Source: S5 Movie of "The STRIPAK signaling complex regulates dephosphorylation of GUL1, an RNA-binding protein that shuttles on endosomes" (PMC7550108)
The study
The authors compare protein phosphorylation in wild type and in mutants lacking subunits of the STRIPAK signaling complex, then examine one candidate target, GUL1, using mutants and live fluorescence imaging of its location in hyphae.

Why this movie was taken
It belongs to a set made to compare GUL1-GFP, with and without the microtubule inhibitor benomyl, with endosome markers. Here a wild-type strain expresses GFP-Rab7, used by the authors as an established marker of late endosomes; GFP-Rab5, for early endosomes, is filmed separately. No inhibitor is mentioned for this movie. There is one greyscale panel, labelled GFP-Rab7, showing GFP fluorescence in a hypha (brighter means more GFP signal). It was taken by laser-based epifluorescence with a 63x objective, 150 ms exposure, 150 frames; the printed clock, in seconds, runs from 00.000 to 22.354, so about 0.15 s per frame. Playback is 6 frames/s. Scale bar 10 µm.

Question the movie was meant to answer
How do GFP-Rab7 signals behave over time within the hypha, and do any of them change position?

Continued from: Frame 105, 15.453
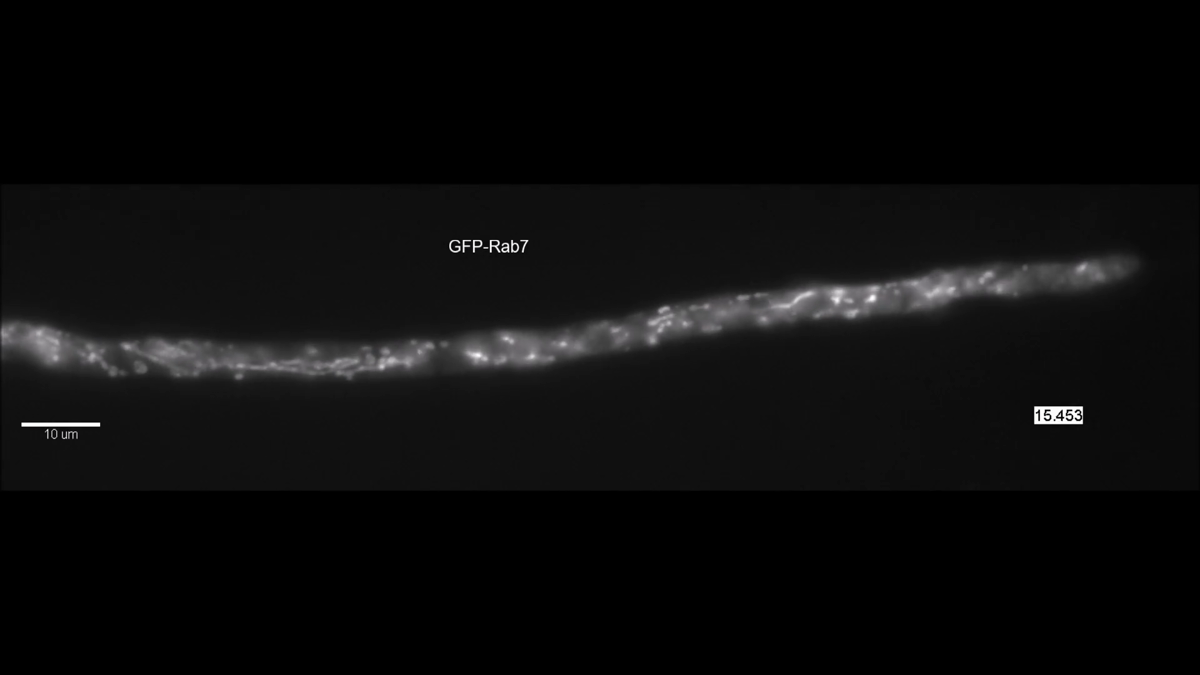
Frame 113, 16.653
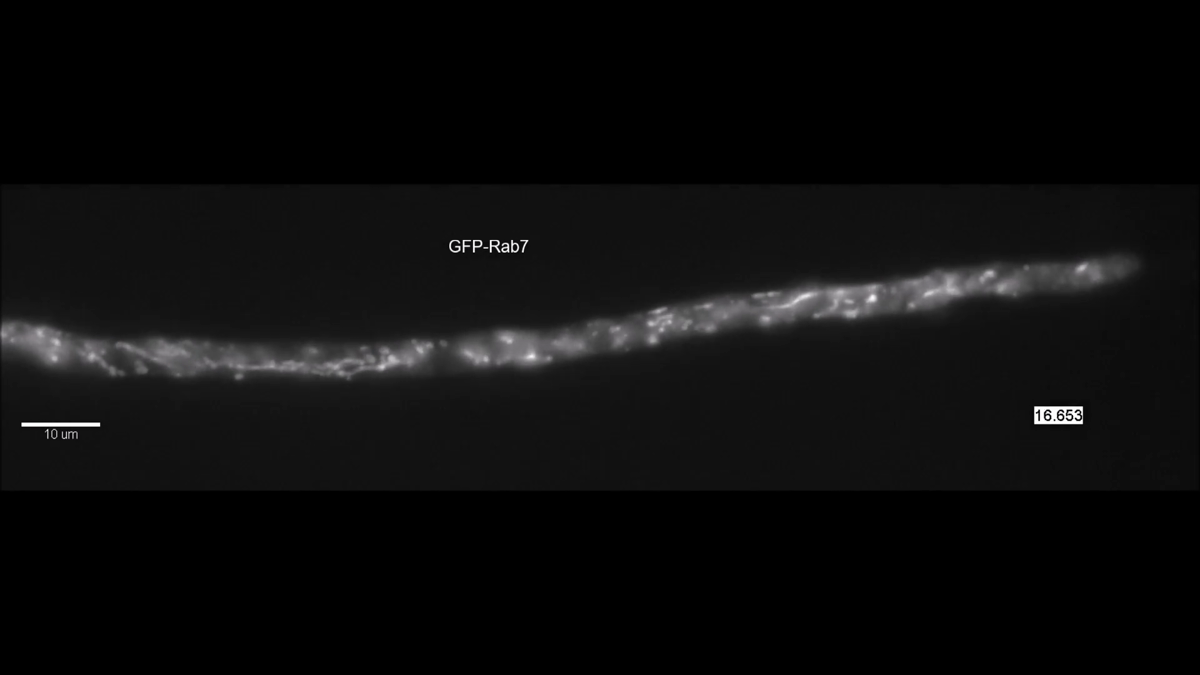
Two Rab7 bodies keep travelling along the upper cortex in step, adding about 1.7 µm toward the apex in these 1.2 s. Their pace, about 1-1.8 µm/s, is somewhat slower than before and still motor-like, and membranes on the opposite cortex shift much less, so they move through the cytoplasm rather than with it.

Elsewhere Rab7 membranes reshape in place. On the apical side of the dim gap, the brightest body loses its intense core by about 15.9 s, leaving an oblique rod roughly 2-3 µm long with a small bead at its cortical end, which then persists. The membrane has probably turned or moved partly out of focus, since overlapping bodies would sum their signal. Rab7-rich membrane spreading along a tubule is possible; bleaching is unlikely because a neighbouring cortical spot grows brighter by 16.65 s. Beside it a small curved element fades by about 16 s, and I cannot tell whether it joined a neighbour. On the basal side, a punctum becomes a short rod of about 1.5 µm reaching toward the docked pair, consistent with a tubule extending or tilting into view. The small round body within the gap barely moves, so local remodelling and directed transport go on side by side.

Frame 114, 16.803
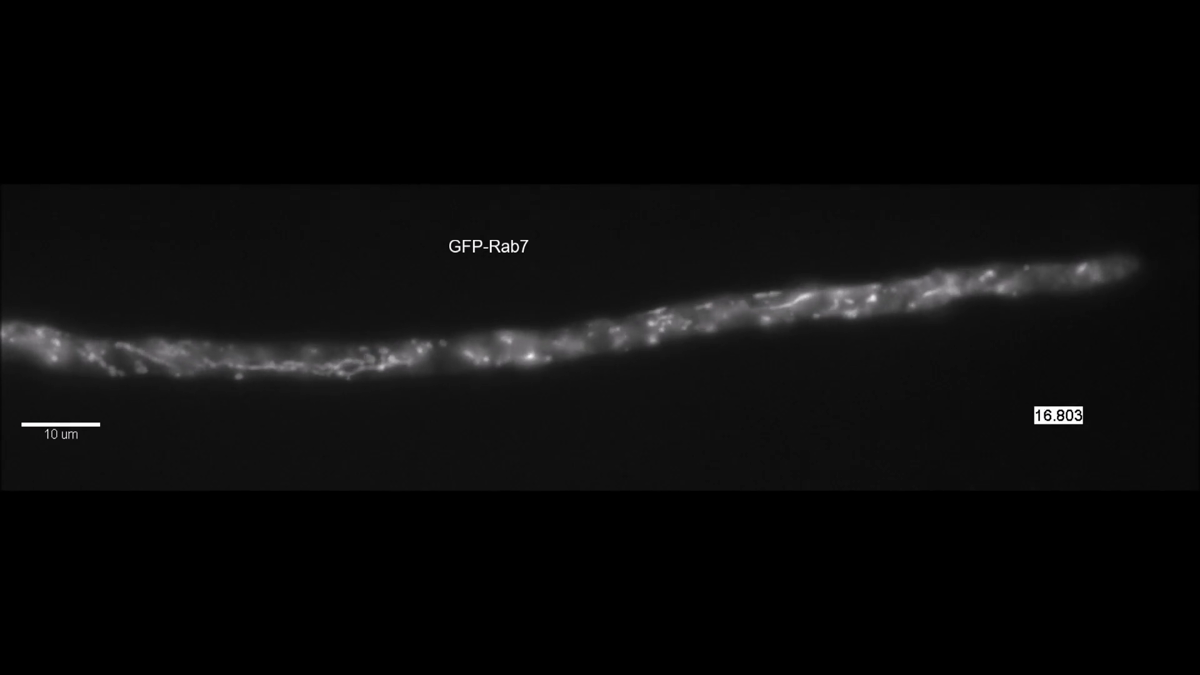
Over this single 0.15 s step, the Rab7 membranes of the subapical zone essentially hold still. The long curved tubule, the brightest body, the lower cortical cluster and the rod nearer the tip all keep their places. A motor-driven endosome at 2-3 µm/s would move only about 0.3-0.45 µm in this time, yet even a shift that small is not evident in these bodies. They are therefore anchored or pausing at this moment, although one step cannot rule out slow or intermittent movement. The travelling pair at the upper cortex differs: it shifts about 0.15 µm farther toward the apex, consistent with a slowing run but close to what one step can show.

The other differences are slight: the small rod between the curved element and the brightest body looks a little more tilted, and the link from that curved element to the punctum at its cortical foot looks weaker. Both could be small flexing of tethered late-endosomal or vacuolar tubules, but they are close to frame-to-frame flicker, so I would not call this fission.

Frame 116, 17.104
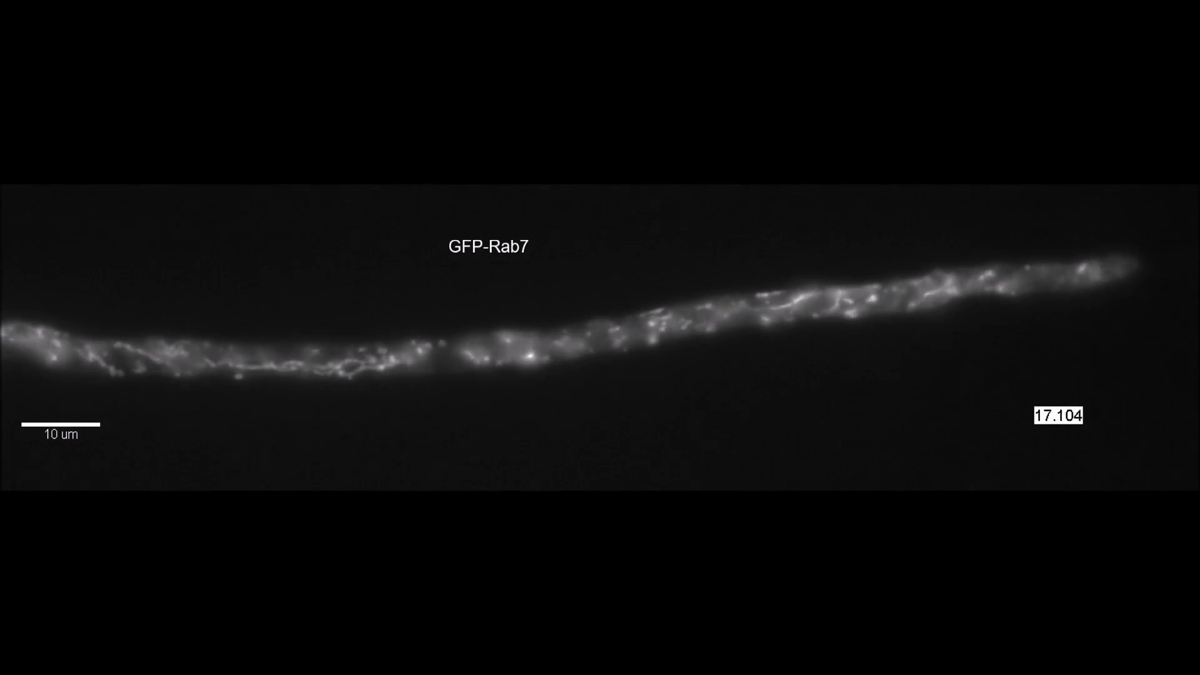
The two Rab7 bodies at the upper cortex finish most of their run over these 0.3 s. They move about 0.3 µm farther, and by 17.1 s the rear one lies beside the basal part of the long curved tubule, roughly 5-6 µm from where it set out at about 13.5 s. Slowing there suggests docking or a pause. Basal to them, a short cortical rod starts to draw out a thin tail toward the base.

Just behind the Rab7-poor apical zone membranes stay anchored, with one slight change at a cortical body. A faint arm about 1-1.5 µm long becomes visible by 17.1 s on the body's basal side. Growing that far within one or two frames would need several micrometres per second or more, so an existing thin tubule more probably swung into focus. It is faint enough that it needs to persist before it counts as remodelling. The oblique rod, the paired beads and the lone punctum at the opposite cortex do not shift. Farther back, the curved element and its cortical foot still look connected, which supports reading the weaker link in the last note as flicker rather than fission.

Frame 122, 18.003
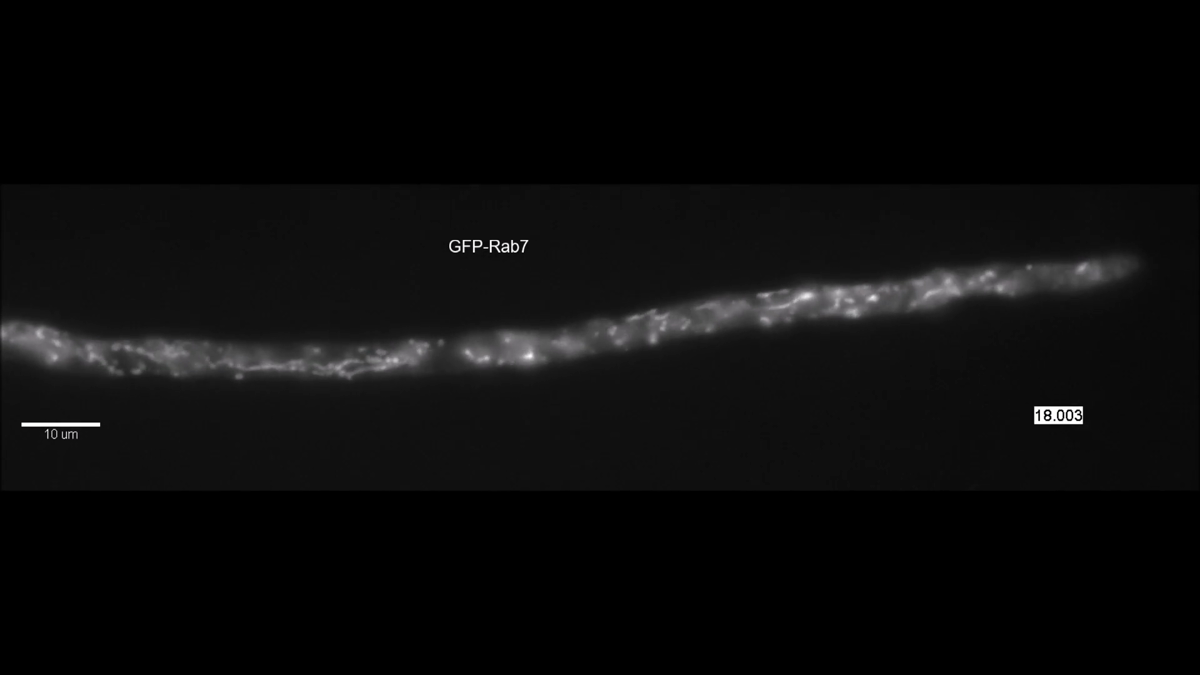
A Rab7 tubule at the upper cortex extends toward the base, opposite to the earlier runs. From a short rod it lengthens steadily so that its free basal end advances about 2 µm in 0.9 s, while its apical end stays near the cluster it came from. That pace suits a motor pulling a thin late-endosomal or vacuolar tubule along a microtubule, and it shows that movement is possible in both directions. Of the pair that travelled apically, the rear body has now stopped and the leading one moves on by about 1 µm, which is how the two come to lie farther apart.

Behind the Rab7-poor apical zone, membranes stay anchored while small beads separate out beside them. The faint arm on the basal side of the cortical body has persisted, so it was more than flicker; by about 17.7 s it reads as a discrete spot roughly 1.5 µm from the body, which itself does not move. Across the hypha, the paired beads keep their places, but a third spot becomes clear on their basal side by 18.0 s. Thin tubules gathering into swellings would explain both, as would small late endosomes docking nearby or coming into focus; neither spot can be followed arriving.

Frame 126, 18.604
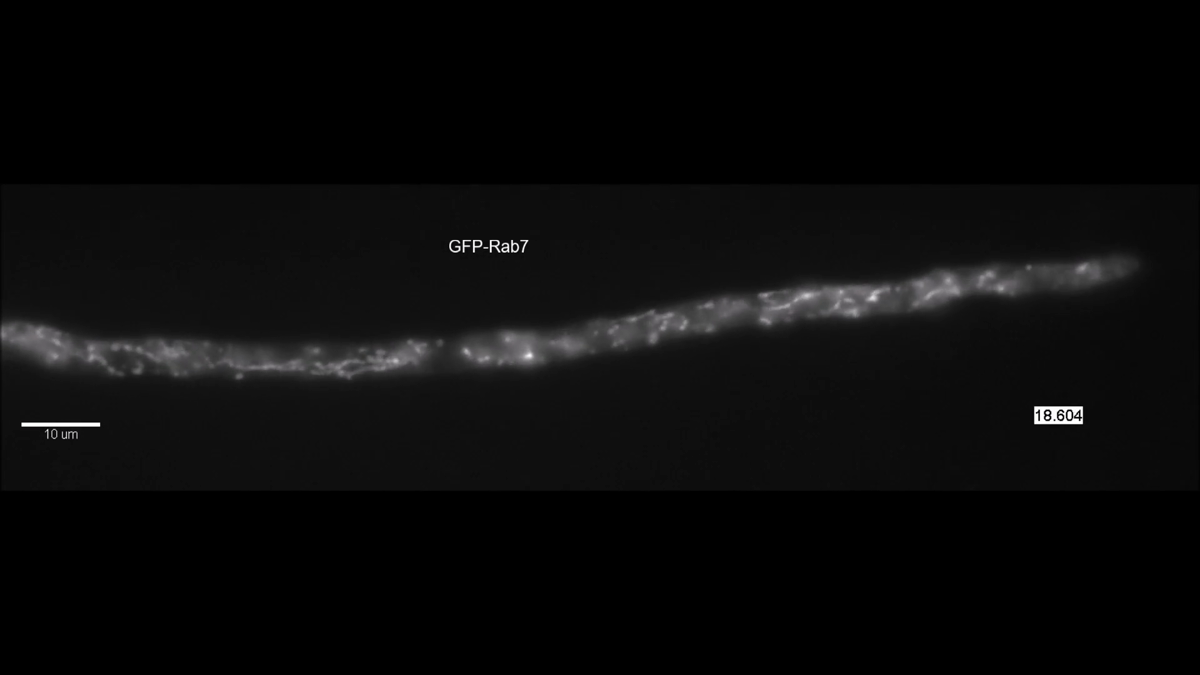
Rab7 membranes in the subapical zone again keep their anchors while a link between two of them becomes clearer. The bright body on the basal side of a dim stretch of cytoplasm first has only a faint haze and small puncta beside it at the cortex. From about 18.3 s a curved arm shows between them, and by 18.6 s it is a nearly continuous strand about 2 µm long that stops short of a separate apical punctum. Because a trace of it was already there, an existing late-endosomal or vacuolar tubule probably straightened, gained Rab7-rich membrane or came into better focus; fusion of body and puncta is possible but unproven.

Farther back, a short upright rod leans slightly and thins where it meets its upper spot, consistent with flexing. The small oblong body beside it, the lower cortical cluster and the oblique rod across the dim stretch hold still, so the hypha has not drifted. No directed run is traceable.

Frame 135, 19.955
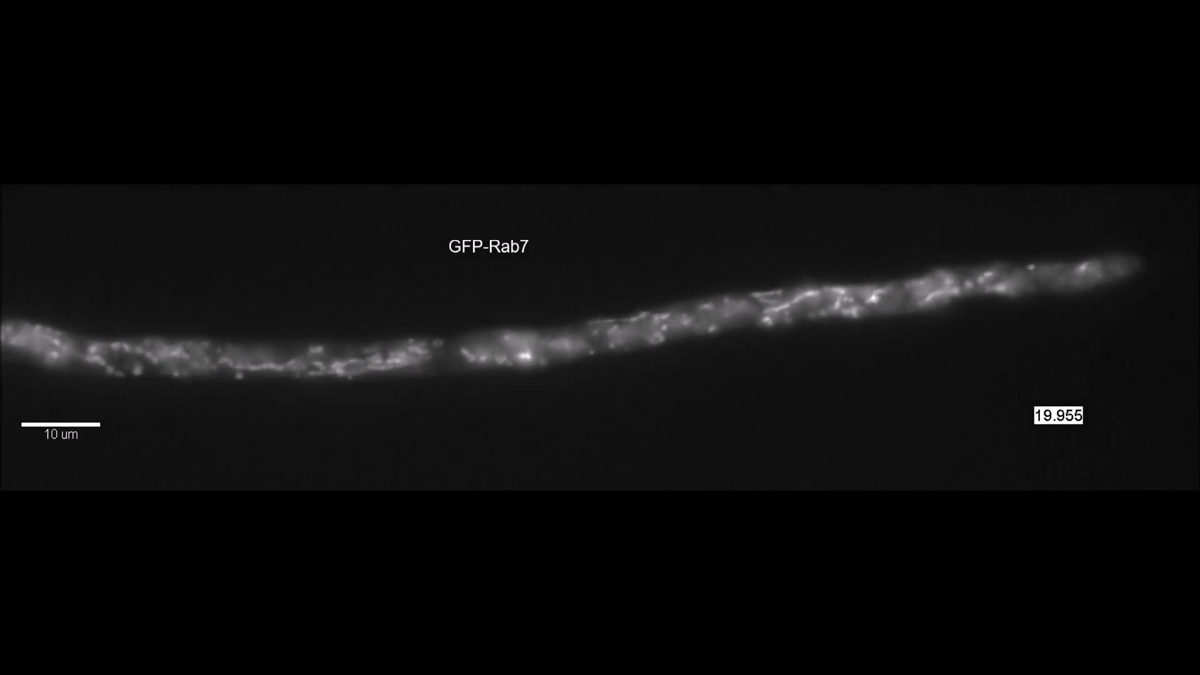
A Rab7 punctum crosses a dim stretch of cytoplasm in the subapical zone while the membranes on either side keep their anchors. The punctum lying just beyond the bright body's arm moves steadily toward the apex from about 18.6 s and reaches the membrane on the far side by the end of this interval, about 1.5 µm at roughly 1 µm/s, dimming as it goes. A late endosome hauled to a new docking site would do this; it could also be pushed by moving cytoplasm. The arm itself loses its outer part and a shorter stub remains, so the tubule retracted or partly left focus.

Basal to this, the spot above the upright rod broadens into a cortical patch by about 19.35 s and persists, and the long curved tubule reads as a smoother strand reaching close to it, though fusion is unproven. At the upper cortex farther back, the tubule that had extended basally gains a thin continuation of about 4 µm in the same direction by 19.5-19.9 s, either by further extension or as a faint part comes into focus. The lower cortical cluster holds still, arguing against drift. Far back, the long strand dims slightly, but its core stays continuous.

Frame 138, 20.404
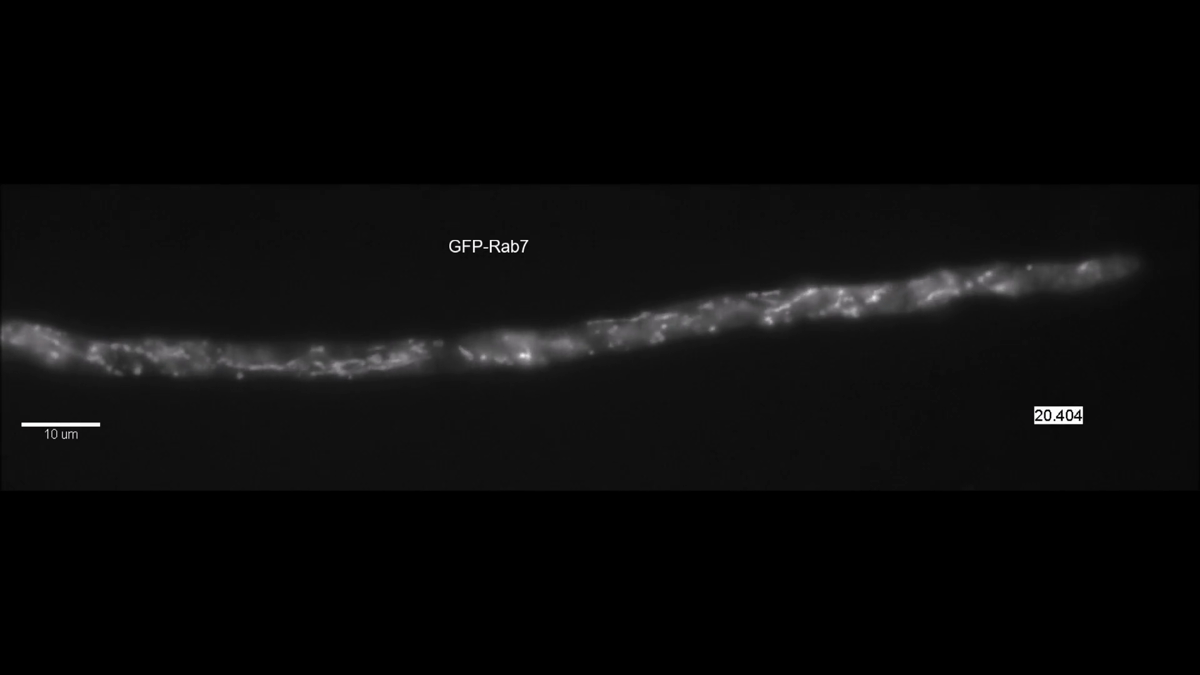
Rab7 membranes in the subapical zone stay anchored while one of them draws in. The cortical patch above the upright rod, about 1.5 µm wide at 19.96 s, narrows by 20.25 s to a single compact punctum, with the rod still hanging from it as a thinner stalk. The broadening in the last note was therefore reversible, lasting roughly a second, so it is not good evidence of stable fusion with the long curved tubule. Rab7-rich membrane may have gathered back into one swelling, or a short tubule on its basal side may have retracted or left focus.

The neighbouring bright body keeps its short arm, so retraction there has paused. The lower cortical cluster and the oblique rod across the dim stretch hold still, arguing against hypha drift. A motor-driven endosome could cover about 1-1.4 µm in this interval, but I can follow no punctum leaving the patch, which again favours local reshaping over transport.

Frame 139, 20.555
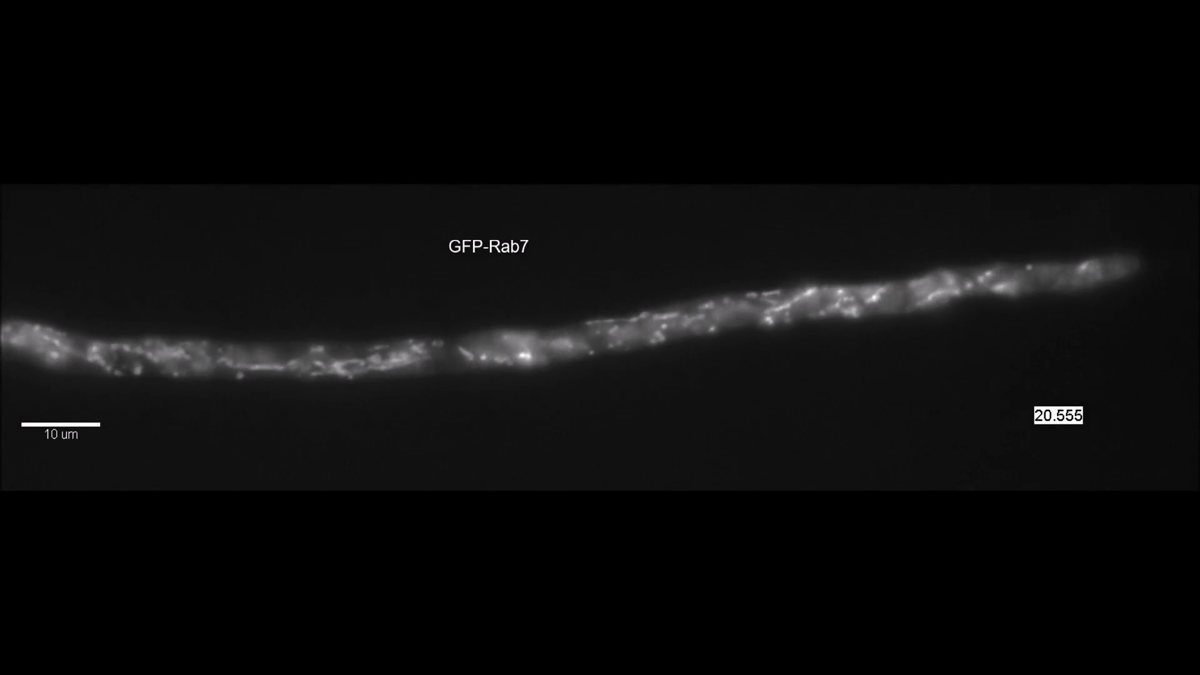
Over this single 0.15 s step, the Rab7 membranes of the subapical zone hold their places, and the only notable change is in the stalk below the compact cortical punctum. The stalk dims just beneath the punctum, leaving a gap of roughly 0.5 µm above the upright rod, while punctum and rod stay where they were. The punctum also looks rounder, so membrane may be gathering into it as the neck thins, the kind of step that could precede fission. A thin neck tilting out of focus would look the same, and one frame is too little to call the link broken, especially since links here have faded and returned before.

The bright body with its short arm, the long curved tubule and the lower cortical cluster do not shift visibly, even though a motor-driven endosome could move 0.3-0.45 µm. Anchoring or a pause therefore still fits, with no directed run.

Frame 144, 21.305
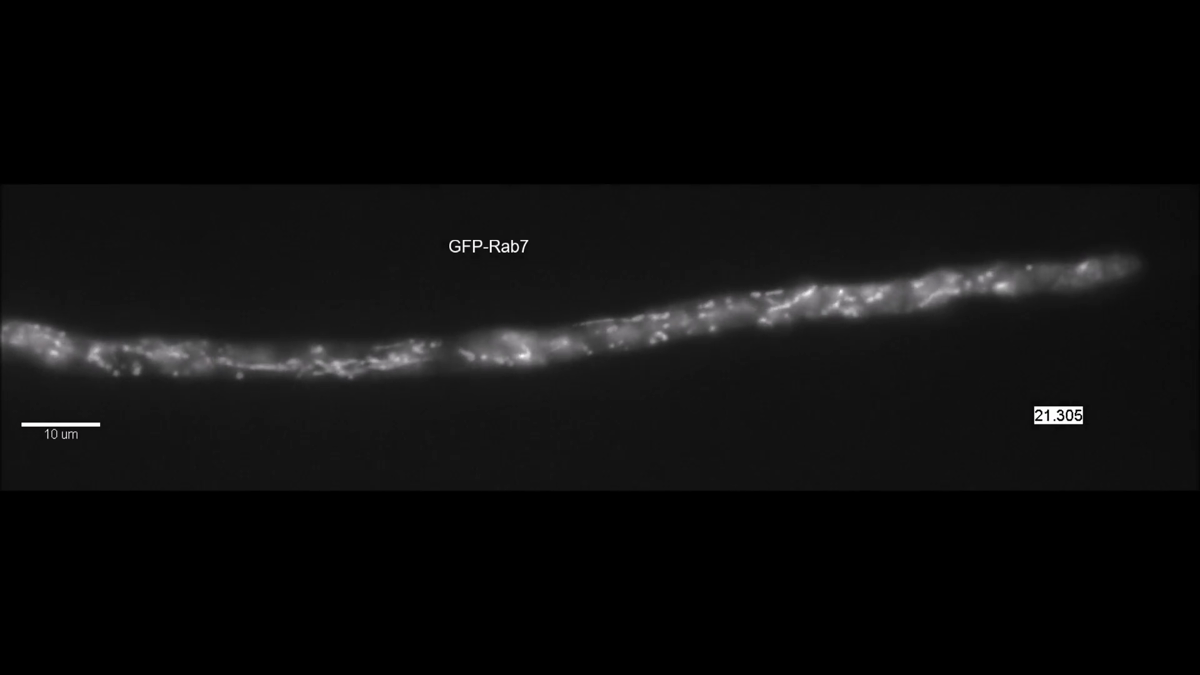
Rab7 membranes in the subapical zone keep their anchors while the brightest body resolves into parts. The body on the basal side of the dim stretch loses its single intense core from about 21.0 s, and by 21.3 s it reads as two adjoining lobes, with its short arm fainter. Overlapping late-endosomal or vacuolar membranes sliding or tilting apart would explain this, as would Rab7-rich membrane spreading out. The lobes stay within the body's original footprint, so nothing has been carried away. Across the dim stretch, a short Rab7 patch about 1 µm long becomes distinct at the upper cortex by about 21.0 s and persists. It lies close to where the punctum that crossed the stretch was heading, so added or redistributed membrane is possible, though it may simply have come into focus.

The clearest movement is farther back at the upper cortex, where the thin straight tubule extends its free end toward the base again by about 1 µm, faint at its leading tip. This continues its earlier direction and suits renewed pulling by a motor. The link beneath the compact punctum is faintly visible again, which weakens the fission reading of the last note, and the oblique rod opposite holds still, arguing against drift.

